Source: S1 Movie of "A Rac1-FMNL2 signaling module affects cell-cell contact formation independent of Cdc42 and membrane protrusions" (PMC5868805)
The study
The authors work with human breast epithelial MCF10A cells and ask what the actin assembly factor FMNL2, a formin, does in membrane protrusions and where neighbouring cells meet, and which Rho GTPases act upstream of it. They use CRISPR/Cas9 knockout, siRNA and a light-activatable form of the GTPase Rac1 (PA-Rac1).

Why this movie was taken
It follows FMNL2 in living cells while Rac1 is switched on. The cells are FMNL2 knockout (FMNL2-/-) cells stably expressing full-length FMNL2-GFP and mCherry-PA-Rac1. The 488 nm laser that images GFP also activates PA-Rac1, so Rac1 is activated continuously throughout. Left panel: FMNL2-GFP (green), showing where FMNL2 is. Right panel: mCherry-PA-Rac1 in inverted grey (darker means more signal), which shows where the PA-Rac1 protein is and outlines the cells; it does not report Rac1 activity. Confocal time-lapse, 63x oil objective, one frame every 5 s; the printed clock runs from 0 to 410 s. No scale bar is given.

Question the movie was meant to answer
Where is FMNL2 in these cells, and does its distribution or the behaviour of the cell edges change while Rac1 is activated?

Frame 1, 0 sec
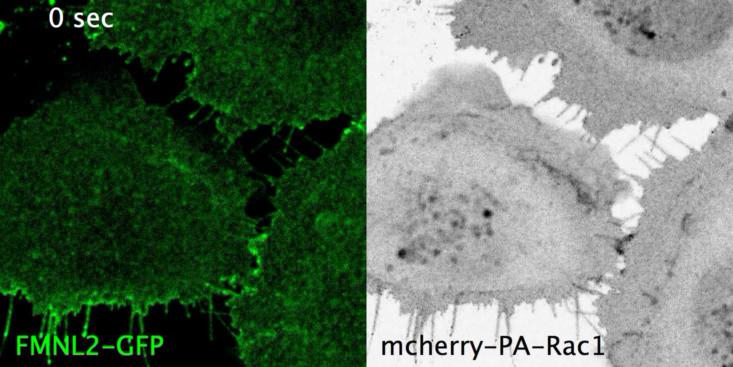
These MCF10A cells are close to contact but not yet sealed together. Three cells border narrow gaps, which thin processes span, and the central cell also extends straight fibres from its lower free edge. These could be filopodia or retraction fibres left as the edge withdrew; one frame cannot separate them.

FMNL2 is a formin, known from other work to be myristoylated, held autoinhibited until a Rho GTPase binds, and then able to elongate actin filaments at their barbed ends. Rac1 also drives branched actin through WAVE and Arp2/3, which pushes out lamellipodia. In PA-Rac1, a LOV domain blocks effector binding until blue light releases it, so each GFP scan renews activation. The test is whether edges then advance, and whether FMNL2 accumulates at them or where cells meet.

FMNL2 already lines the plasma membrane, strongest along the serrated lower edge, its fibres and the contact with the right-hand neighbour, over a diffuse, grainy cell-body signal. The central cell's smooth upper margin carries little FMNL2 although PA-Rac1 fills it; its blurred outline suggests it lies partly out of focus. PA-Rac1 is mostly diffuse, with puncta that are probably vesicles and dark streaks that may be membrane folds. This is approximately the pre-activation baseline, unless focusing light already activated some Rac1.

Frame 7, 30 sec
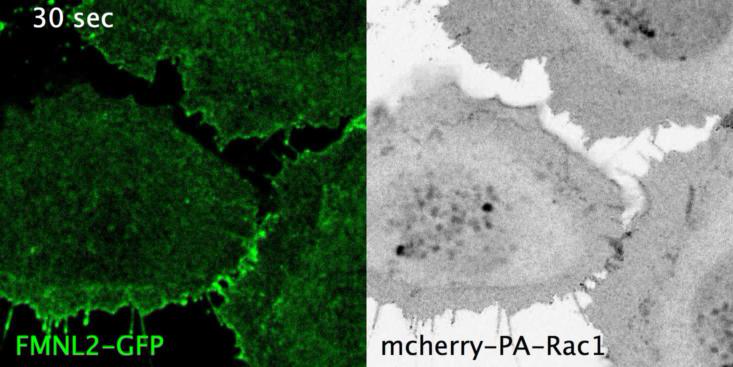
Within 30 s of imaging, the cells spread outward along most attached edges, as expected if light-released Rac1 is driving Arp2/3-branched actin. The upper and right-hand cells push into the gaps, absorbing or losing several spanning processes. The central cell's lower lamella advances while its fibres shorten from both ends: their FMNL2-bright tips also move inward, and in the clearest fibre this accounts for most of the lost length. Moving tips fit filopodia that are shrinking or being carried by retrograde actin flow better than anchored retraction fibres; in MCF10A cells FMNL2 is known to sit at the tips of growing filopodia (PMC10046779). With no unactivated control, ongoing spreading cannot be excluded.

FMNL2 stays with these moving membranes. It forms a sharper line along the upper cell's margin, a broader band at the central cell's lower edge, and a longer bright zone at the right-hand contact, suggesting recruitment, although crowded or folded membrane could also raise the signal.

The central cell's upper margin instead withdraws: its smooth lobe blurs from about 10 s and is largely gone by 25 s, leaving a wider gap. This FMNL2-poor lobe was probably a weakly attached ruffle lifting and folding back. The PA-Rac1 streaks behind it fade simultaneously, consistent with membrane folds flattening.

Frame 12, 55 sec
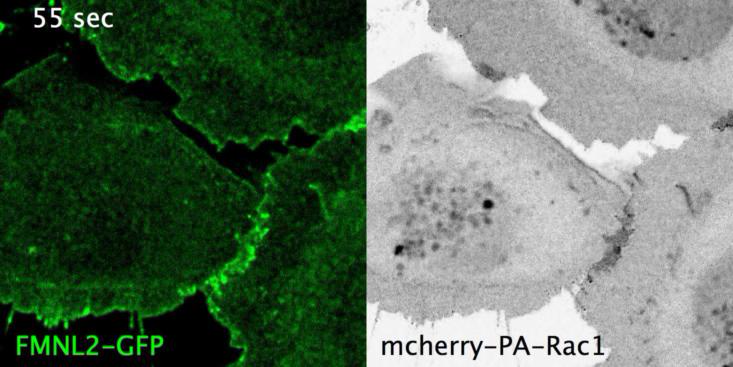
The cells now move from spreading to overlapping, as continued Rac1 activation probably keeps driving their lamellipodia into the remaining gaps. At the right-hand contact the small openings close, and the PA-Rac1 band widens and darkens, as expected where two thin lamellae stack. FMNL2 fills the same zone as a broad, jagged band with short fingers. Because both proteins rise there, doubled membrane explains part of the FMNL2 signal; recruitment to a forming junction remains possible.

The central cell's upper lobe returns, mostly between 35 and 40 s. It was therefore lifting and settling back or re-extending, rather than simply withdrawing, and the returning PA-Rac1 streaks argue against lasting flattening. By 55 s FMNL2 lines its sharp outer edge without a matching PA-Rac1 rim, better evidence of selective enrichment. Nearby, a dark PA-Rac1 patch at the upper cell's margin probably marks first overlap.

In the right-hand cell, FMNL2 also marks a curved PA-Rac1 streak, probably a dorsal ruffle.

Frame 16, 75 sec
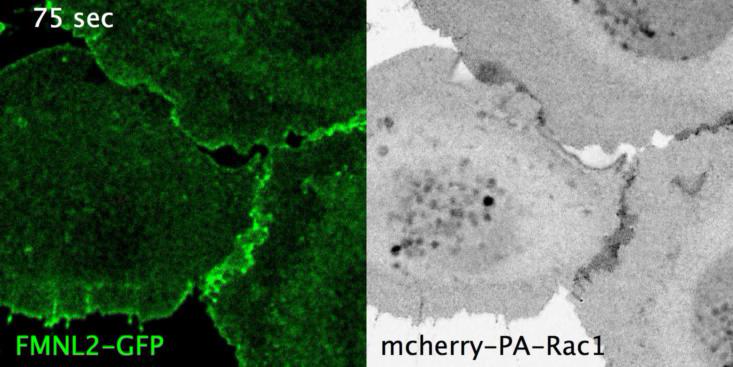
The central and upper cells now meet along a longer front, as continued Rac1 activation probably keeps pushing the central cell's lobe across their gap. Beside the small overlap already present at 55 s, their edges touch at one corner around 60-65 s, then a rounded bulge fills the space between, nearly closed by 70 s and sealed by 75 s. The PA-Rac1 streaks behind the lobe break up as it spreads, so folded membrane may now be unfolding after all. Openings remain on both sides, including a concave pocket near the three-cell corner that probably hangs under tension between contacts.

FMNL2 marks the new contact as a thin line, stronger at the touching corner, while the upper-right contact lengthens as a bright band. Yet the overlap patch, where PA-Rac1 roughly equals both cells added together, shows less FMNL2 than that sum, so stacked cytoplasm alone does not make FMNL2 bright; recruitment to particular membranes becomes more likely.

Below, the fibres keep shortening and FMNL2 streaks now lie inside the lower lamella. The brightest is a former fibre tip that crossed the nearly stationary edge at about 50 s and kept moving inward, as retrograde actin flow would carry it. The presumed dorsal ruffle bends into a V.

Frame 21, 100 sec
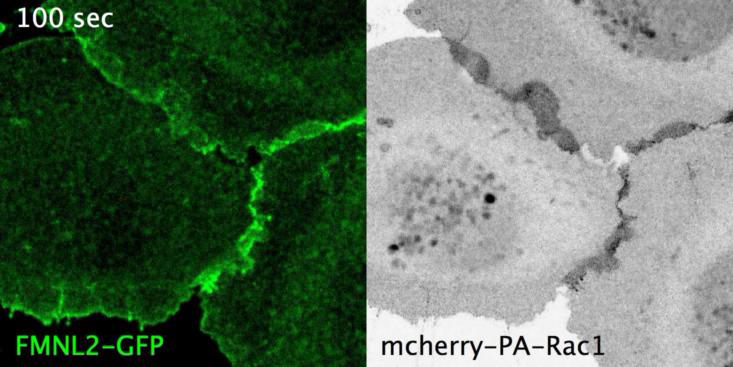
The cells continue to seal their gaps, and continued Rac1 activation is probably driving lamellipodia beyond first contact, so that neighbours slide over or under one another. Along the central-upper contact, separate PA-Rac1 patches enlarge and link into a nearly continuous overlap, whose density is close to the two cells added together, as stacking predicts. Its rounded fronts bulge into the upper cell, suggesting that the central cell supplies most of the advance. The folds behind this lobe fade, again consistent with membrane unfolding.

The upper cell pushes a rounded lobe into the pocket, mainly around 80-85 s, leaving a crescent, so this edge is protruding rather than simply hanging under tension. The gap on the other side of the three-cell corner closes by about 95 s.

FMNL2 is brightest along the base of these overlap lobes, at the upper cell's margin, and draws only a faint line at their advancing fronts. The interior carries no more FMNL2 than the two cells would give together. That favours enrichment at particular contacting edges over doubled cytoplasm. The right-hand contact, by contrast, narrows in both channels, so its overlap is partly retracting or straightening. The presumed dorsal ruffle collapses.

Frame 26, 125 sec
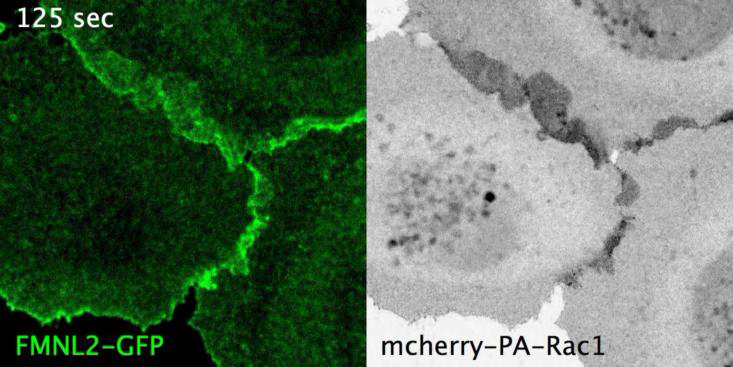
The cells tighten around their last openings and extend their overlaps, as expected if ongoing Rac1 activation keeps lamellipodia moving after contact. The upper cell's lobe fills the crescent by about 115 s and then slides past the central cell's edge, adding a new PA-Rac1-dense wedge and leaving only a pinhole at the three-cell corner. The long central-upper overlap broadens on both flanks, so both cells now probably contribute, not mainly the central one. From about 110 s, a fresh lobe also bulges into the right-hand cell just below the corner.

FMNL2 outlines these lobes and increasingly fills the central-upper overlap, including places where PA-Rac1 was already dense. This weakens the earlier contrast between bright margins and a dim interior: FMNL2 may be recruited late to the apposed membranes, although a small focus shift could contribute.

Along most of the central cell's lower free edge, which has hardly advanced since about 60-80 s, the internal FMNL2 streaks fade and the fibres are reduced to stubs, leaving a continuous rim. The lamella is therefore not overrunning them now; the fibres drawn inward are probably being dismantled. Meanwhile the open wedge beside the right-hand cell keeps narrowing.

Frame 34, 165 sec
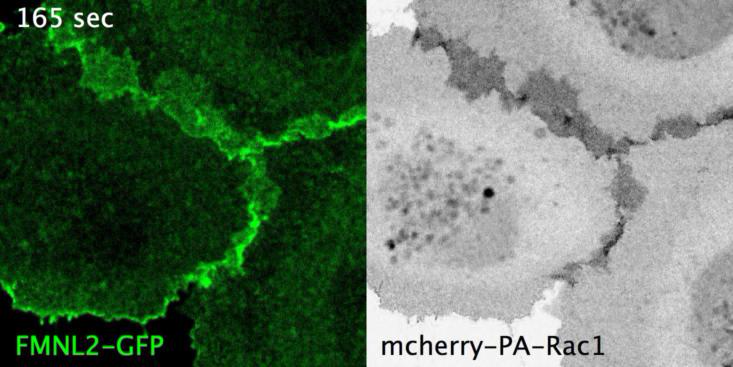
The cells finish closing this three-cell corner and start to remodel the overlaps. The last pinhole seals by about 140 s, and the central-upper contact extends outward at its far end, where a new overlap forms around 150 s. A small hole opens lower on the right-hand contact around 135-150 s and reseals by about 160 s, so that contact is still loosely joined.

The central-upper lobes change from smooth and rounded to serrated from about 140 s, and the neck between them thins, while the total overlap reaches its broadest at about 160 s. Their fronts have probably slowed, advancing in some places and snagging or retracting in others; small filopodia are an alternative. Short spikes also persist along the lower free edge, which barely moves. The open wedge beside the right-hand cell widens briefly at 150-160 s as that cell's edge blurs, probably lifting, before the cell pushes back in by 165 s.

FMNL2 loses its crisp lobe outlines and lies more evenly within the overlaps, supporting later accumulation on apposed membranes. Yet the outer part of one lobe holds clearly less FMNL2 than the other at similar PA-Rac1 density, so overlap alone does not set its level. FMNL2 stays strongest along the narrow contacts.

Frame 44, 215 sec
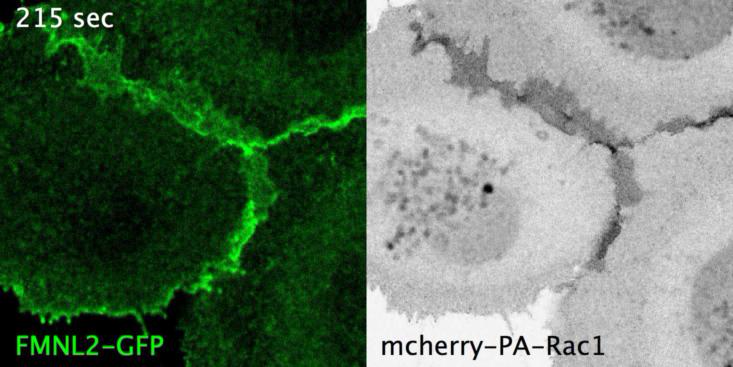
The cells shift from extending their overlaps to pulling back and straightening them, although the laser still renews Rac1 activation. Rac1 activation therefore no longer guarantees net advance; contractile actomyosin or contact-triggered retraction probably now offsets it locally. Along the central-upper contact, the PA-Rac1-dense lobes shrink gradually, most clearly from about 190 s, leaving tapered spikes. This mostly supports retraction around anchored points, but the longest spike reaches slightly beyond the old front, so filopodial growth may contribute. The upper-right overlap narrows in parallel. A small hole reopens low on the right-hand contact at about 185 s and this time persists, so that end is already loosening.

The lower free edge slips back slightly after its long stall: its FMNL2 rim dims and breaks into short spikes, and a stub already present at 165 s is drawn out into a longer fibre, probably a retraction fibre. The right-hand cell still creeps into the wedge, so the response differs by edge.

FMNL2 stays high on the narrow contacts and gathers at the three-cell corner by 180-200 s, perhaps through junction tightening. The persistent lobe below the corner remains comparatively FMNL2-poor next to these contacts, again arguing that overlap alone does not set its level.

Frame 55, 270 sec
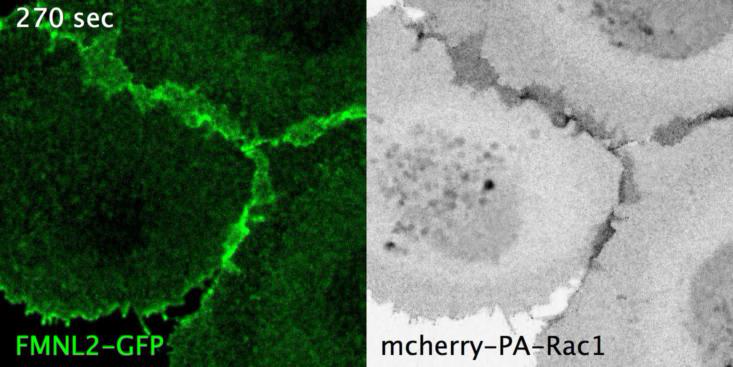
The cells now partly undo their new contacts, which shows that early overlap is reversible even with Rac1 continuously reactivated. The central and right-hand cells unzip from the lower end of their contact: the last overlap below the persistent hole parts at about 220-230 s, and the free wedge widens as the right-hand cell's edge draws back. Thin strands still cross the narrow top of this opening, so tension on sparse adhesions probably pulls the cells apart. At 250-255 s the right-hand cell reverses and sends a lobe across the wedge, turning its upper part into a slit that is nearly enclosed by 260 s; then that bridge opens again.

Tiny gaps or very thin spots also reappear beside the three-cell corner, so its earlier closure was not a stable seal. The corner sharpens as neighbouring overlaps shrink, again suggesting tension, yet a fresh rounded PA-Rac1 overlap grows along the upper-right contact from about 250 s, so protrusion continues locally.

FMNL2 outlines that new lobe and both separated edges, and stays bright on the narrow contact and its short spikes, probably retraction fibres. FMNL2 enrichment therefore marks contacting and moving membrane, but does not by itself guarantee lasting adhesion.

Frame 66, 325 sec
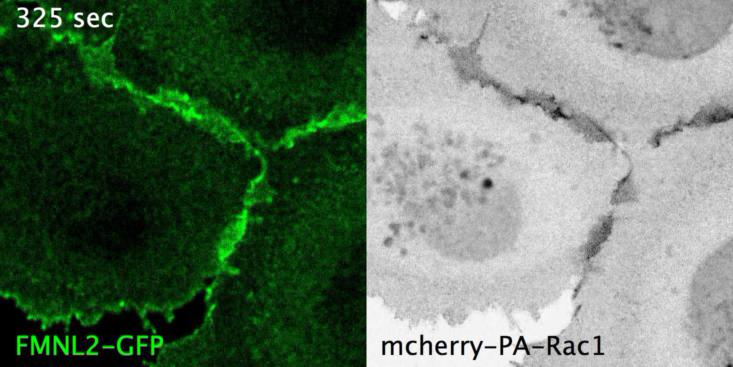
The cells keep trading broad overlap for narrow contact, and the three-cell corner loosens further, so contractility or contact-triggered retraction probably still outweighs protrusion here despite renewed Rac1 activation. Along the upper-right contact, the fresh overlap lobe holds until about 290 s, then collapses by 300 s. Its FMNL2 band now ends short of the corner. Just below the corner, the overlap thins to a smooth arc, mainly from 305 s, leaving a triangular remnant; the pale PA-Rac1 beside it suggests a thin lamella or small gap.

FMNL2 no longer concentrates at the corner, so its earlier gathering there was not lasting junction tightening. It remains strong along the narrower central-upper band and in a spindle on the right-hand contact.

Two spikes beside that spindle stay in place, supporting anchored retraction fibres. The far overlap shrinks around a long spike, though its tip probably also extends. Below, the slit partly rezips near 300 s, then loosens, while the right-hand cell reaches beneath it again. Away from the contacts, the central cell's lower free edge starts to advance again from about 290 s, so its long stall was not permanent.

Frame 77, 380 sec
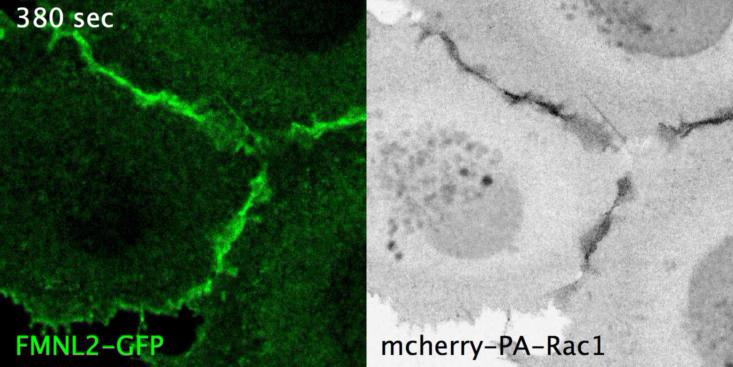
The cells finish converting most of their broad overlap into narrow contacts while the three-cell corner comes apart, consistent with contractile tension outpacing Rac1-driven protrusion there. The far central-upper overlap collapses by about 345 s into a thin line that stays rich in FMNL2, and its long spike disappears. At the corner, the FMNL2 arc between the central and right-hand cells fades and breaks by 380 s, its triangular remnant shrinks to a knob, and the upper-right contact's end frays back. The pale PA-Rac1 left between them could be small gaps or very thin lamellae.

Protrusion continues locally: the overlap beside the corner widens into the central cell around 360 s, yet its FMNL2 dims, again separating FMNL2 level from overlap. A fine straight fibre beside it, clearest from 370 s, may be a retraction fibre or filopodium.

Below, the central and right-hand cells rezip the slit by about 345 s and largely hold it, so unzipping was also reversible. FMNL2 lines this renewed contact, and the spikes beside the spindle stay anchored.

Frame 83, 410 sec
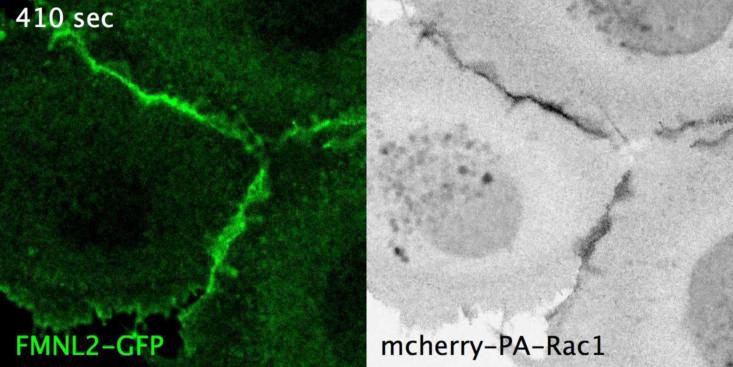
The cells end with narrower contacts but no uniform seal, as retraction and local protrusion continue under renewed Rac1 activation. The central-upper overlap beside the corner holds until about 390 s, then collapses into a thin line rich in both proteins, and the fine fibre there shortens, suggesting a retracting process. The three-cell corner loosens further: its pale PA-Rac1 area, probably thin lamella with small gaps, grows until about 395 s and then fluctuates, although FMNL2 strands reach toward it.

Along the upper-right contact, a second FMNL2-lined line peels into the right-hand cell from about 385-390 s. By 400 s PA-Rac1 between the two lines is no denser than in one cell, so a ruffle or membrane fold is likelier than a new lobe sliding over the neighbour. Below, the central and right-hand cells unzip again: holes appear at about 400 s and open into the free space by 410 s, so the rezipping did not last. Yet the open wedge beneath keeps narrowing until about 400 s, mainly as the right-hand cell advances, so protrusion and unzipping occur close together.

FMNL2 thus stays on contacts and moving edges throughout. Most gap closure came early and contact remodelling later, but without an unactivated control neither can be assigned to Rac1 alone.

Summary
FMNL2 is a membrane-associated formin. Active Rac1 is known to drive branched-actin lamellipodia, and formins can elongate filaments alongside them. FMNL2's isolated N-terminus binds Cdc42 but not Rac1 in vitro (PMC4432619), so Rac1 may act on it indirectly. In the first 30 s, these MCF10A cells spread into the gaps and their FMNL2-tipped fibres shortened, although the central cell's upper lobe briefly lifted. The central and upper cells first overlapped at about 55 s and met along their front at 60-75 s, and the last three-cell opening closed by about 140 s. Lamellae kept moving after contact, making overlaps that were broadest at about 160-190 s.

The balance then shifted toward retraction at the contacts, although the laser kept renewing activation. From about 190 s the overlaps shrank, to about half their peak area by the end. Most of the lower free edge had already stalled by 60-80 s; it slipped back slightly by about 220 s and advanced again from about 290 s. The lower end of the right-hand contact loosened from 185 s, parted by about 225 s, rezipped by 345 s and reopened by 410 s. The three-cell corner loosened, while the central-upper overlap collapsed into a narrow, FMNL2-rich line. Contractile actomyosin probably opposes protrusion here, but myosin and actin were not imaged.

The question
The movie answers this partly. It shows clearly where FMNL2 is: at the plasma membrane, on fibres and their tips, at free and advancing edges, and most strongly at cell contacts, over a diffuse cell-body signal (0, 75, 165 and 410 s). Its distribution and the edges do change: free edges facing a neighbour become FMNL2-lined contacts by 75-165 s, overlaps fill with FMNL2 by 165 s, and narrow bright lines remain at 410 s. Selective enrichment is supported: within the central-upper overlap PA-Rac1 stays within about 10% of the two cells added together up to 165 s, as stacking predicts, while average FMNL2 rises from about 1.1 times that sum at 100 s to 1.3 times by 125-165 s. These are display intensities, so the excess is approximate. Causation is unresolved: there is no dark period, light-insensitive Rac1 or Rac1 activity readout, and FMNL2's necessity is untested. In a companion movie without PA-Rac1 (S3), control-siRNA cells also gather FMNL2 at contacts, over tens of minutes, and the band looks weaker after Rac1 siRNA, so contact enrichment does not require light activation.

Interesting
1. FMNL2 first marks the margins of the overlap lobes, mainly along their base (100 s), and fills them later (125-165 s). It may be recruited to apposed membranes after contact, perhaps with cadherin adhesion. Confidence is moderate: stacking alone does not explain the excess, but focus may contribute. Test: image FMNL2-GFP with a membrane marker and E-cadherin, with and without calcium.

2. Overlap reverses despite continuous illumination, and the three-cell corner and the lower end of the right-hand contact reopen. Contact-triggered contractility could outweigh Rac1, or Rac1 output could adapt. Reversal is certain; its cause is not. Test: add a myosin reporter, a ROCK inhibitor and a Rac1 activity sensor spectrally compatible with PA-Rac1.

3. FMNL2-bright fibre tips below the central cell move steadily inward from the start. The clearest one crosses the cell edge at about 50 s and travels on inside the lamella for about another minute. Retrograde actin flow could carry shrinking filopodia, with FMNL2 still attached, back into the cell. The inward movement is clear; its cause is a guess. Test: image FMNL2-GFP with a spectrally compatible actin speckle marker and a filopodial bundle marker, with and without a myosin inhibitor.

